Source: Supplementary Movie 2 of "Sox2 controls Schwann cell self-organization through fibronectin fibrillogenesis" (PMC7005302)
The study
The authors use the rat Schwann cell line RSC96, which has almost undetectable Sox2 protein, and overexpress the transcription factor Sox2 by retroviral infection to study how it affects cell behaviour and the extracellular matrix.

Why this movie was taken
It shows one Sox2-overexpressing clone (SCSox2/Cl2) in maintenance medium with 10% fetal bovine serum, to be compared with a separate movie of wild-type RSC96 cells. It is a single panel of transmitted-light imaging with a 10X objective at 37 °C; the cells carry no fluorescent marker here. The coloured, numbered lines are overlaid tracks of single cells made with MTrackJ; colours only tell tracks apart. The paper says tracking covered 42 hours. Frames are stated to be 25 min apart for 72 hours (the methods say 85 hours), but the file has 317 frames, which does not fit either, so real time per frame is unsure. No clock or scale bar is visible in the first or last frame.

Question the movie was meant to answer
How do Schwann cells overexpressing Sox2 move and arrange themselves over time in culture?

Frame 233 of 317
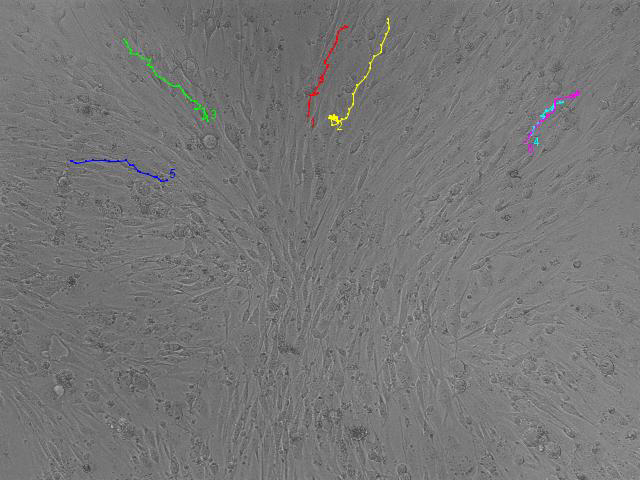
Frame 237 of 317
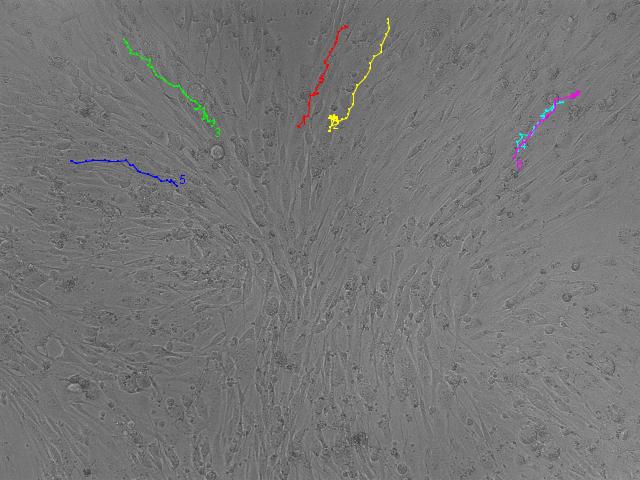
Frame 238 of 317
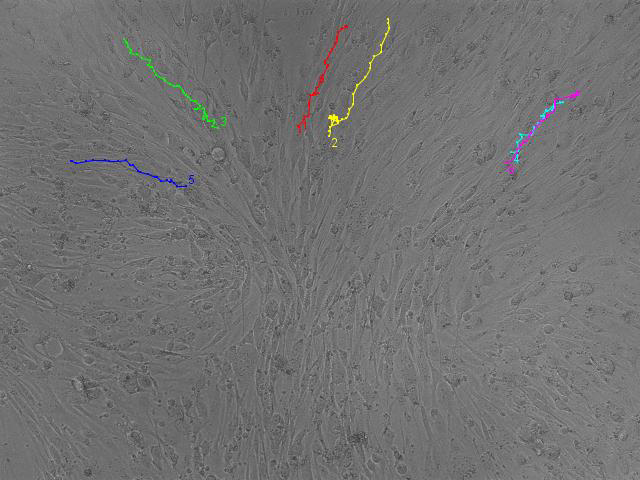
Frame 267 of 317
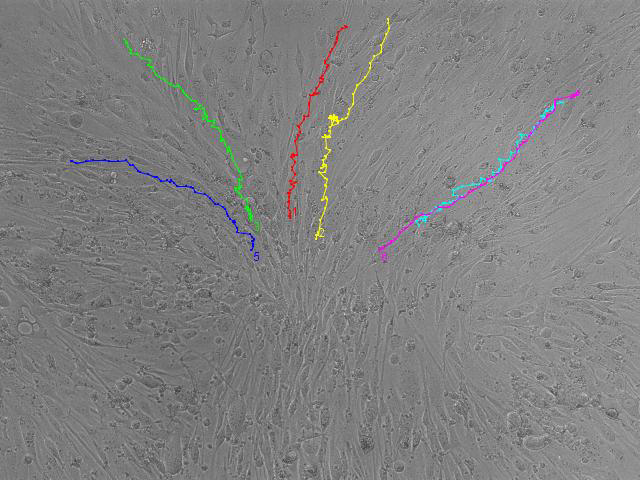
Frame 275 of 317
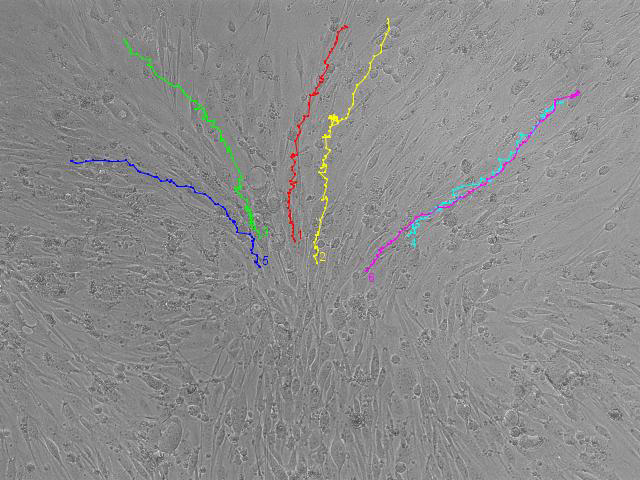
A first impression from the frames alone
Cells funnel into the waist without a clear speed-up, so the cell balance does not close. Seen: the six tracked Sox2-overexpressing cells start spread over most of the field's width and end nearly parallel in a band about a sixth as wide. By eye, only cell 3 clearly speeds up; cells 1 and 5 keep roughly their earlier pace. Inference: if their neighbours move the same way, the waist must gain cells, stack them in layers, lose them by death, or balance the inflow with cells moving up the stream. The stream does not visibly widen. Piling up or hidden counterflow would say more about cord formation than alignment alone. Selected tracks could exaggerate the effect.

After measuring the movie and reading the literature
Six funnelling cells hide two-way cell traffic
The six cells drawn in the movie all pour into a narrow waist, but roughly as many untracked neighbours move up the same aligned paths as move down them, so the six tracks give no evidence that cells pile up there.

Sox2-overexpressing Schwann cells align into an hourglass in this movie, and six drawn tracks run down its upper fan into the waist. The first reader observed that they crowd together without speeding up, and inferred that something must balance the inflow.

The observation holds: 6 of 6 tracks converge, about sixfold in width, while three slow, one is steady and two speed up, some values being read by eye.

The inference was conditional on neighbours moving the same way, and they do not. I tracked unselected features with a method that recovers an imposed drift and returns nothing on unrelated frames, then linked repeats into distinct chains. In frames 100-192, before any overlay, 89 of 172 chains in the stream move down and 71 move up; in frames 198-312 the two windows give 49 against 55 and 34 against 31. Convergence of the motion into the waist is zero or slightly negative in three boxes and two windows, against roughly +0.04 per frame if all moved like the six.

Several results limit this. Late tracklets that are not de-duplicated favour down (121 against 26; a check: gross 0.79-0.97 against 0.32-0.35). Overlay masking hides late downflow, although the convergence estimate barely changes when the same masks are applied to clean frames. Slight negative convergence means a small outflow. Cells were not counted, and layering, death and division were not measured, so the true balance is untested.

Direction is shared locally but weakly. Side-by-side agreement exceeds chance to about 50 px. The left column goes mostly down and the others mostly up in frames 100-192 (p = 0.0006), but not significantly later, and direction at a place fades within tens of frames. Movie 6 shows similar sorting. Movie 4 shows two-way motion without sorting. Three wild-type or FN-knockout movies lack a shared axis, but also lack a confluent aligned layer, so fibronectin as the cause is inferred only.

Figure 1f plots the six tracks. Figures 1, 3 and 4 and the passages and legends read contain no opposed traffic or cell balance; Supplementary Fig. 1 could not be displayed. Antiparallel streams are known in endothelium on grooves, and two-way motion in neural progenitors. This is a new case of a known kind, in one field. Its use is a caution: the Sox2 cells measured here share an axis more than a heading, and six one-way tracks cannot show net transport.

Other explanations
(1) Real accumulation or layering at the waist. For: late tracklets are biased down (gross 0.79-0.97 down vs 0.32-0.35 up px/frame; 121 vs 26 long tracklets), the mask hides some downflow, and kymograph traces cross, so overlap is possible. Against: convergence is not positive in 3 boxes in 2 windows, net velocity is about even along the late stream (0.35-0.67), texture does not rise in the waist relative to the field (weak proxy). 0.15.
(2) Loss by death. Debris is visible but uncounted; not needed by the measured motion. Untested. 0.05 as main account.
(3) Independent two-way motion along a shared axis, without lanes. For: movie 4 shows none (0.33 antiparallel, 0.37 parallel at 5-40 px), polar memory at one place is 0.09-0.20 after 36 frames, late columns are not significant, and 12-20 px agreement may be two features of one cell. Against: sideways agreement above chance at 20-50 px in frames 100-198 in movies 2 and 6. 0.45.
(4) Drift or tracking artefact. Against: opposite directions at once, small drift, clean controls, individual up-movers visible. 0.03.
(5) Minor net flow from wide to narrow end, as in neural progenitors on ratchets. For: late net flow above the waist points into it. Against: it continues away from the waist below. 0.2, compatible with the main reading.

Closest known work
Nearest, opened by passages: PMC9120158. Endothelial monolayers on microgrooves form periodic antiparallel streams 100-150 µm wide with fairly constant positions; the authors expect such streams wherever orientation is externally constrained. Same: opposed motion on a shared axis. Differs: fabricated grooves and endothelium, versus an apparently unpatterned dish, a Schwann line, a curved hourglass, and weaker, changing sorting. Left as new: only this cell type and setting, with no net inflow at a waist in one field.
PMC11923915, opened by passages: neural progenitors that travel back and forth show net flow to the narrow end of fabricated splay channels, with opposite flows in neighbouring zones. Same: two-way motion in funnel-shaped alignment; differs: patterned substrate and net transport.
Abstract only: PMC10372565 (fibroblast density near defects not explained by migration); PMC10198726 (fibronectin remodelling and neural crest streams). Duclos 2018, spontaneous shear flow in confined cellular nematics, seen only as a citation in PMC9120158.

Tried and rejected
Fixed lanes throughout: rejected, left-right sorting is significant only in frames 100-192 and polar correlation at one place falls to 0.07-0.17 after 64 frames. Exact balance: rejected, several boxes show small net outflow. Tracklet counts as cell counts: replaced by linked chains, which weakened the sorting (a check vs). Automated overlay recovery failed; in a check cells 5 and 6 jumped to other colours and are not used. Kymograph slopes saturate near 2 px/frame, only their sign is used, and after frame 198 they are more strongly downward than the chains (up to 93% down in the left lane). Texture is a poor density measure. A check returned nothing and was replaced by checks. Fast or deforming cells are under-sampled.

